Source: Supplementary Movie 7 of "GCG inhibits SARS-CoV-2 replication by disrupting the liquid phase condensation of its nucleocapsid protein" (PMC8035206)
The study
The authors study the nucleocapsid (N) protein of SARS-CoV-2, which binds RNA and takes part in packaging the viral genome. They examine how purified N protein and RNA behave together in solution and in cells, which parts of the protein matter, and how chemicals affect this.

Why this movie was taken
It belongs to a set comparing full-length N with truncated versions (Supplementary Movies 7 to 11); this one is the full-length protein. There are no cells: recombinant N fused to mEGFP (20 µM), made in E. coli, is mixed with a 60-nt piece of viral RNA labelled with Cy5 (100 ng/µl) and filmed in a glass-bottom dish. mEGFP reports the protein, apparently shown in green; Cy5 reports the RNA, apparently shown in red; yellow would then mean both signals overlap. Single panel. The red clock at top right appears to read hours:minutes:seconds and runs from 0 to about 31 min, about one frame per minute. No scale bar is visible.

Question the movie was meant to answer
How are full-length N protein and viral RNA distributed in the solution, and does this change over time?

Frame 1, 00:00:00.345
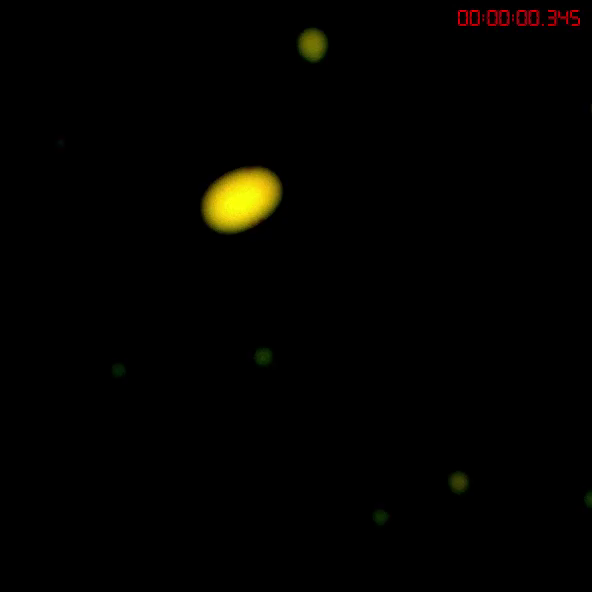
The full-length SARS-CoV-2 N protein has already separated from solution together with the viral RNA by the first recorded time point, so mixing must have come earlier and the onset of condensation is not in view. From other work, N has an RNA-binding domain and a dimerization domain, joined and flanked by flexible, positively charged stretches. Each dimer can therefore grip several RNA backbones, and each 60-nt RNA can bridge several dimers. Such a multivalent network can condense into a dense, liquid-like phase, a plausible way to concentrate N on the genome for packaging.

The largest body carries strong mEGFP and Cy5 signals throughout, so protein and RNA share one compartment, while the surrounding solution is comparatively depleted, though dilute molecules may fall below the display range. The smaller, rounder droplets are dimmer, and several show mostly mEGFP; they may hold less RNA, or simply lie partly outside the focal plane with Cy5 too weak to see. Smooth, rounded outlines suggest surface tension and a liquid. The large droplet's oval shape may mean it is still relaxing after a fusion, or is deformed by flow or contact with the glass. Whether it rounds up, and whether droplets merge, will test fluidity.

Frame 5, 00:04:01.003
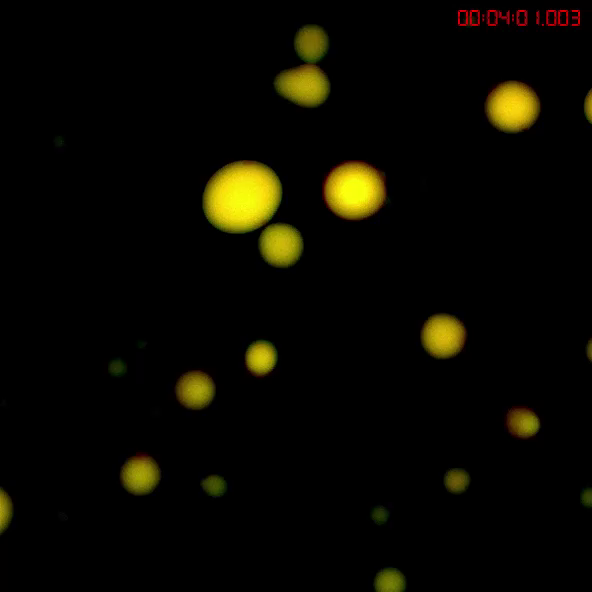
The N–RNA condensates behave as a liquid, but a sluggish one. The large oval droplet becomes much rounder over these four minutes, its length-to-width ratio falling from 1.4 to below 1.2, which supports the idea that it was still relaxing, probably after a fusion. It widens more than it shortens and covers about 14% more area, so added condensate or spreading on the glass probably contributes too. Near the top, a small droplet touches a bigger one by one minute; their neck then fills until they share a pear-shaped outline. Surface tension drives this, while N–RNA contacts that constantly break and re-form probably set the high viscosity that makes it take minutes. Contact with the glass could also slow it.

Most newcomers appear between frames already large and round, then stay put, so they most likely formed in solution and sank to the imaged plane rather than nucleating here. They carry both mEGFP and Cy5, so co-condensation of protein and RNA is general. The dim central droplet is replaced within a minute by a larger, brighter one, probably through merger with an arrival. Other close neighbours are still separated by a narrow gap, which is closing as they widen.

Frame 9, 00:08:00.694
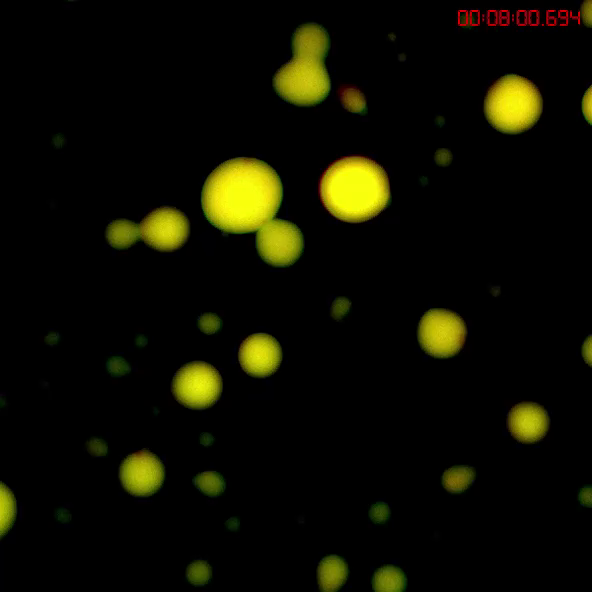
The N–RNA condensates keep coarsening, with neighbours that had stayed apart now joining. Above the large droplet, the small droplet and the pear-shaped body develop a neck by six minutes that has widened clearly by eight. A new pair arrives by five minutes, and a bridge links it by seven. The large droplet, now nearly round, has just formed a narrow neck with the droplet below it. In both older pairs a dark gap narrowed as the droplets widened, and the neck followed within a few minutes. The wait was therefore probably for their edges to meet, although slow drainage of a thin film of solution could add to it.

Isolated droplets also widen and brighten gradually without visible mergers, several covering 20–50% more area. They are probably absorbing unresolved droplets, or settling and spreading on the glass; focus drift could contribute. Uptake of dilute N is likely minor, since other work found soluble N entering existing N–RNA condensates very slowly (PMC7820290). In several, mEGFP gains on Cy5, but Cy5 rises too, so bleaching does not explain the shift. Both signals continue to share the same droplets, and small new ones keep appearing, so the supply from solution probably continues.

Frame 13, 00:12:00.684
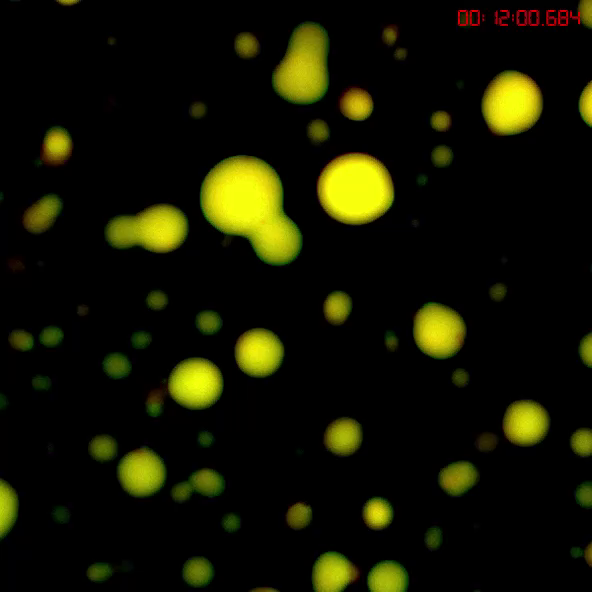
The N–RNA droplets that joined earlier are now flowing into one another, and none has finished. The large droplet and its lower neighbour turn a narrow neck into a broad waist, while the left-hand pair and the body near the top lose most of their constrictions. Surface tension fills the neck first because curvature is sharpest there; rounding the whole body means moving far more viscous material. Small droplets seem faster: in the lower field, a dim one becomes bright and round within the last minute, probably by absorbing an arrival. A shorter relaxation time for smaller bodies is expected of a liquid, though glass contact or gradual stiffening could also slow the large ones.

Many new droplets have settled, so the solution is still supplying condensate. Several arrive with relatively more Cy5 than long-resident small droplets. Bleaching is a poor explanation, because Cy5 and mEGFP both rise in the small residents over these four minutes and Cy5 falls in none of those followed. Droplets moving between channel exposures, slightly different focal planes for the two labels, or a real difference in composition could each separate the signals.

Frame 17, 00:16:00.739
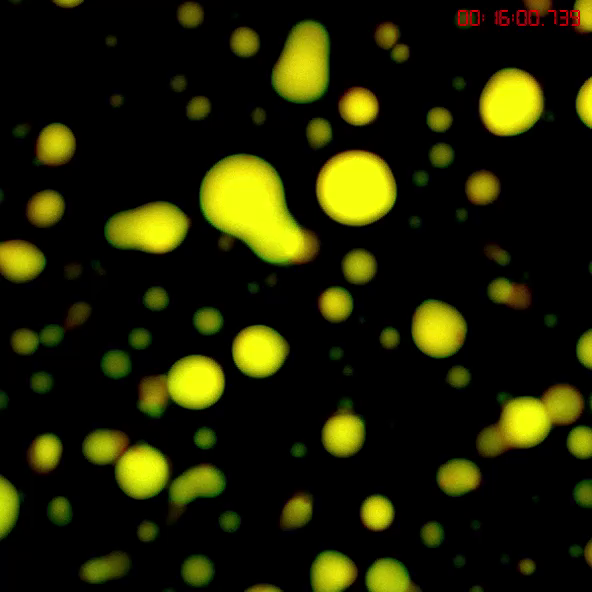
The N–RNA condensates are still relaxing as viscous liquids, and small bodies keep finishing sooner. A small elongated droplet at the left rounds up, and a pair in the lower left fills its narrow neck into a bean shape, all within four minutes. The left-hand pair loses its waist by about 14 minutes, and the top body had already lost nearly all of its own, yet both are still elongated. Filling a neck is therefore quicker than rounding the whole body. This fits relaxation time rising with size, without requiring the material to harden.

Condensate now lands increasingly on or against residents. A newcomer abuts the large fused body by 15 minutes. Others flank a lower-right droplet by 14 minutes to make a chain of three, and both of its necks have begun to open by 16. Some attached partners stay distinct: beside one bright droplet, a Cy5-richer portion sits against an mEGFP-richer one for the whole interval. They hardly move, so motion between exposures cannot explain this separation. Cy5 also rises in the mEGFP-richer portion, so bleaching is not the reason either. They may be unfused, overlapping at different heights, or exchanging RNA and protein slowly.

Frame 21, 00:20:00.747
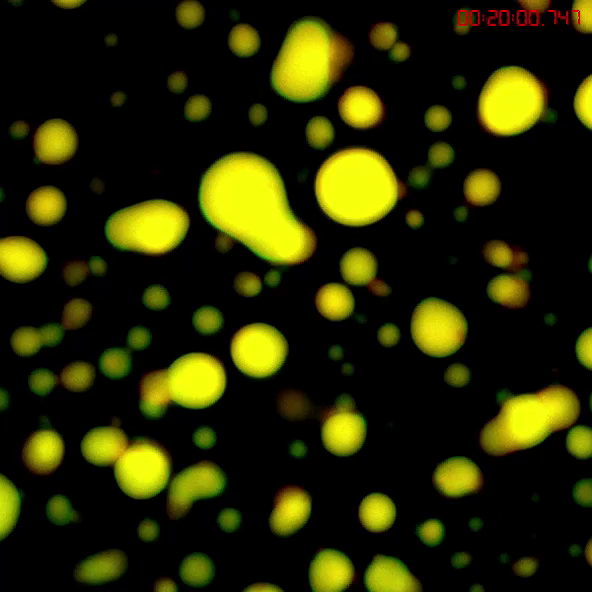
The N–RNA condensates now grow largely by taking in condensate that lands on them, and attached partners keep fusing. The lower-right chain of three fills its necks steadily: the left-hand notch has gone by 18 minutes and the other is nearly gone by 20, leaving one elongated, lobed body. The large body's Cy5-rich cap blends into its tip and gains mEGFP, as expected if protein and RNA mix once the boundary opens. This argues against the material having set solid, although the waist of the large body barely changes.

Fusion is not uniform. The lower-left pair keeps a visible notch, but its neck grows from a bare contact to more than half the smaller droplet's width. The Cy5-richer and mEGFP-richer portions remain distinguishable. Condensate is still arriving, with a Cy5-rich droplet against the top body by 19 minutes. Two mEGFP-rich residents gain brighter centres with relatively more Cy5, probably from droplets landing on top. Both labels rise there and Cy5 does not fall in older droplets, so bleaching is unlikely to make the contrast; a focal offset between channels that reveals higher-lying arrivals in Cy5 first would.

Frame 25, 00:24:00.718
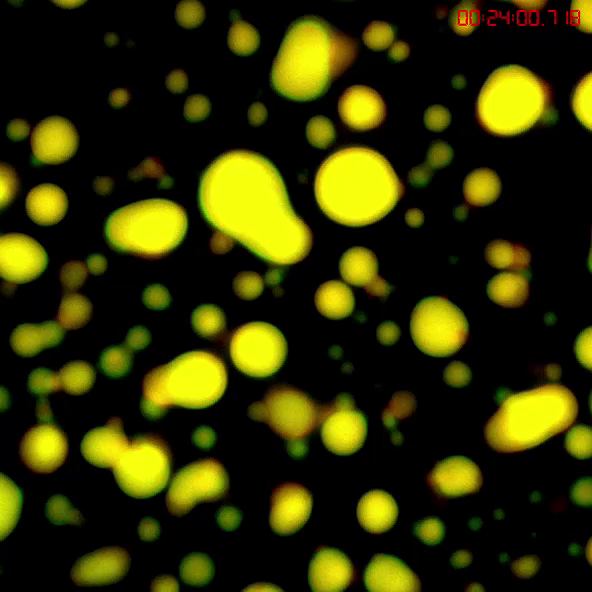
The N–RNA condensates are still fusing as slow liquids, with several junctions continuing to fill. The lower-right chain loses its lobes and shortens into a smooth rod, and the large body's waist fills a little as its tip draws in, so it is still relaxing. The bright droplet with the Cy5-richer partner stretches into a teardrop as their junction fills, while the mEGFP-richer portion beneath stays distinct. That partner was therefore probably unfused rather than exchanging material slowly. The lower-left pair's neck widens slowly and its notch softens, but the top body keeps a sharp boundary with its Cy5-rich cap.

A blurred droplet in the lower centre brightens and sharpens over four minutes, dim and Cy5-rich first, then gaining mEGFP. It is probably sinking into focus, slowed by neighbours it touches, though growth from solution could contribute. That sequence fits a focal offset between channels as the cause of the Cy5-rich look of arrivals, so protein and RNA probably enter together.

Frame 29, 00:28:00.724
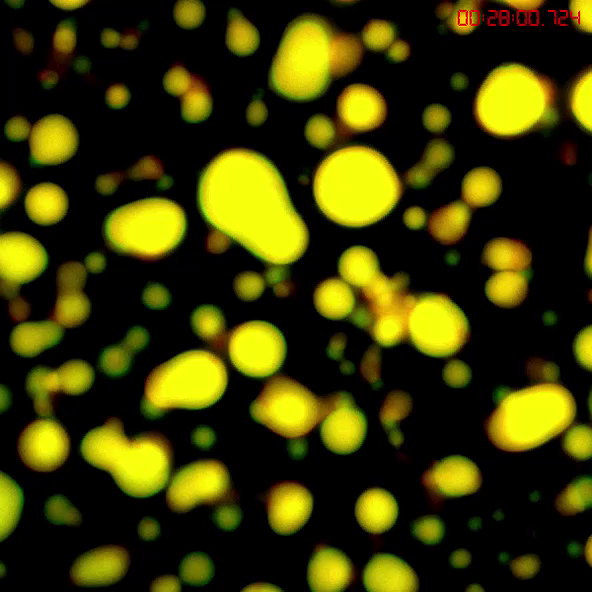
Arriving N–RNA condensate now ties residents together into larger, irregular bodies. Between 25 and 26 minutes a lumpy, Cy5-rich mass lands among the central droplets and bridges several of them. Part of the branched outline was already there: an appendage on the upper droplet and a small round resident are joined to the newcomer. That small resident roughly doubles in both labels within the minute, and the large neighbour's core brightens, so part of the mass probably landed on them. The mass may have been several droplets stuck together in solution, or several landing close together. Two minutes later the cluster is still irregular, so fusion lags behind collision here; gradual stiffening would cause this, but so would several slow fusions running at once.

The material has not set, though. The teardrop with the Cy5-richer partner smooths into an egg, a small dumbbell at the left loses the last of its waist, and the lower-left pair's neck broadens. A Cy5-rich droplet that lands by 27 minutes largely joins outlines with a small neighbour within a minute. The large body's waist fills only slightly, and the top body keeps its boundary with the Cy5-rich cap, which remains unfused or overlaps at a different height. mEGFP and Cy5 still share nearly all the condensate.

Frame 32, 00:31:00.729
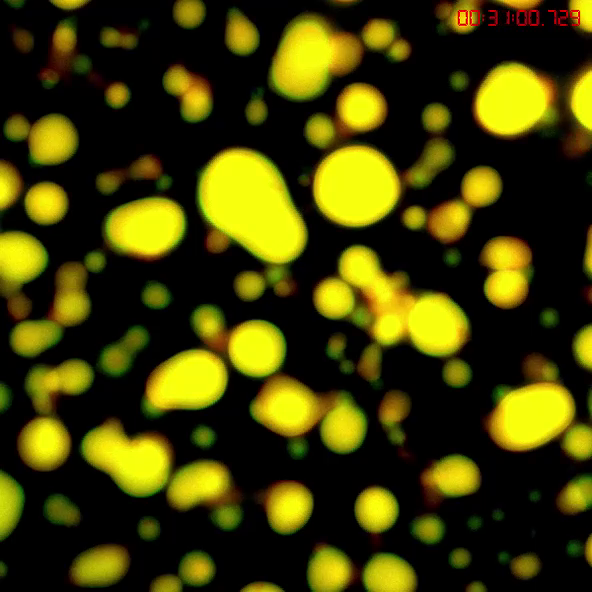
The N–RNA condensates have slowed but not stopped. Few new droplets settle in these three minutes. The supply may be running down, but similar lulls occurred earlier, and landings on condensate that now covers about 40% of the field are harder to see. One mEGFP-rich resident near the lower edge gains a bright, Cy5-rich centre between 29 and 30 minutes, probably from a droplet landing on it. In the branched cluster, the junction with the droplet above thickens and some internal notches soften. The cluster is therefore still fusing, but remains far from round.

The stacked pair to its right keeps a thin dark seam, but the seam is fading: its mEGFP signal rises from about 60% to nearly 80% of the dimmer droplet's. Their edges are closing on each other and a neck may be starting, although blur between brightening neighbours could contribute. The large body is limited by viscous flow, its waist filling only slightly.

Over the whole movie, full-length N and RNA share condensates that grow by settling and coalescence. The growing backlog of irregular shapes could reflect ageing or crowding, and shape alone cannot decide. In the same study's photobleaching movie, N regains roughly half its lost signal in three minutes, so N remains mobile in such droplets, though their age is not stated.

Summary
Full-length N and viral RNA form a dense, viscous liquid phase. From other work, N dimers bind several RNAs and each RNA can bridge dimers; such a network, constantly breaking and re-forming, probably holds the droplets together. Condensation had begun before recording: at 0 min a large oval droplet already carries both labels, and its length-to-width ratio falls from 1.4 to below 1.2 by 4 min. Many droplets then appear already formed, probably settling from solution.

From about 6 min, neighbours whose dark gaps have closed develop necks that surface tension slowly fills. The top and left-hand pairs lose their waists by about 12–14 min. The large droplet joins its lower neighbour at about 8 min, has a broad waist by 16 min, and is still elongated at 31 min. The lower-right chain of three forms at 14 min, fills its necks steadily and is a smooth rod by 24 min. At 25–26 min a mass bridges several central residents into a branched cluster that remains irregular. Covered area rises from about 1% to 40% of the field, while the number of separate bodies peaks at 19–23 min and then falls as they connect. By the end, irregular joined shapes have accumulated, through crowding, ageing or both.

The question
N and RNA occupy the same micrometre-scale droplets rather than spreading evenly (size judged from typical condensates, as there is no scale bar). This co-condensation lasts the whole movie, while the condensate at the imaged plane becomes more abundant, larger and more irregular through settling and fusion. The movie answers the distribution question clearly (0, 8 and 31 min) and the change over time partly (8 to 31 min). Onset is missed, and more droplets at the glass does not prove more condensation in total. Bright droplets saturate the display, so protein-to-RNA ratios and dilute concentrations cannot be read. In the companion movies, the N-terminal domain alone stays diffuse for 31 min (Supplementary Movie 8) and the C-terminal domain alone shows a nearly empty field (Supplementary Movie 9), so neither domain alone reproduces this behaviour. Elsewhere, deleting the C-terminal domain nearly abolished droplets with RNA while deleting the N-terminal domain did not (PMC7737613). RNA dependence still needs a control without RNA.

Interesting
First, shape relaxation is slow, and most apparent waiting before fusion is time for edges to meet. Two early pairs form necks within a few minutes of their dark gaps closing, and the lower-left pair's neck widens from 16 to 31 min. The clearest exception is the top body, which keeps a boundary with its cap from 19 to 31 min; this could reflect a surface barrier, stiffening, or overlap at different heights. Confidence: high for slow relaxation, low for a true barrier. Slow N–RNA fusion and exchange are reported elsewhere (PMC7820290), as is ageing, with about 60% of N immobile after an hour in droplets made with another RNA (PMC7699647). The study's own photobleaching movie (Supplementary Movie 3) shows N regaining about half its lost signal in three minutes. Test with z-stacks, tweezer fusion of size-matched droplets, and photobleaching at known ages.

Second, small isolated droplets do not dissolve near larger ones. Dim droplets seen at 0 min become many times brighter by 31 min, and none of the small residents followed over successive intervals disappears. Coarsening therefore probably runs mainly on settling and coalescence, with little Ostwald ripening (small droplets dissolving to feed large ones). Confidence: moderate, since settling and focus drift may mask loss. Test by tracking droplet volumes in 3D after removing the supply.

Third, arrivals and caps often look Cy5-rich while small residents look mEGFP-rich. Bleaching is unlikely, because Cy5 rises in nearly all residents. In Supplementary Movie 1, made with the same stated concentrations, the smallest droplets look Cy5-rich instead, so focus or display settings probably set the small droplets' tint. Confidence in real differences: low. Test with two-colour beads, z-stacks and swapped dyes.

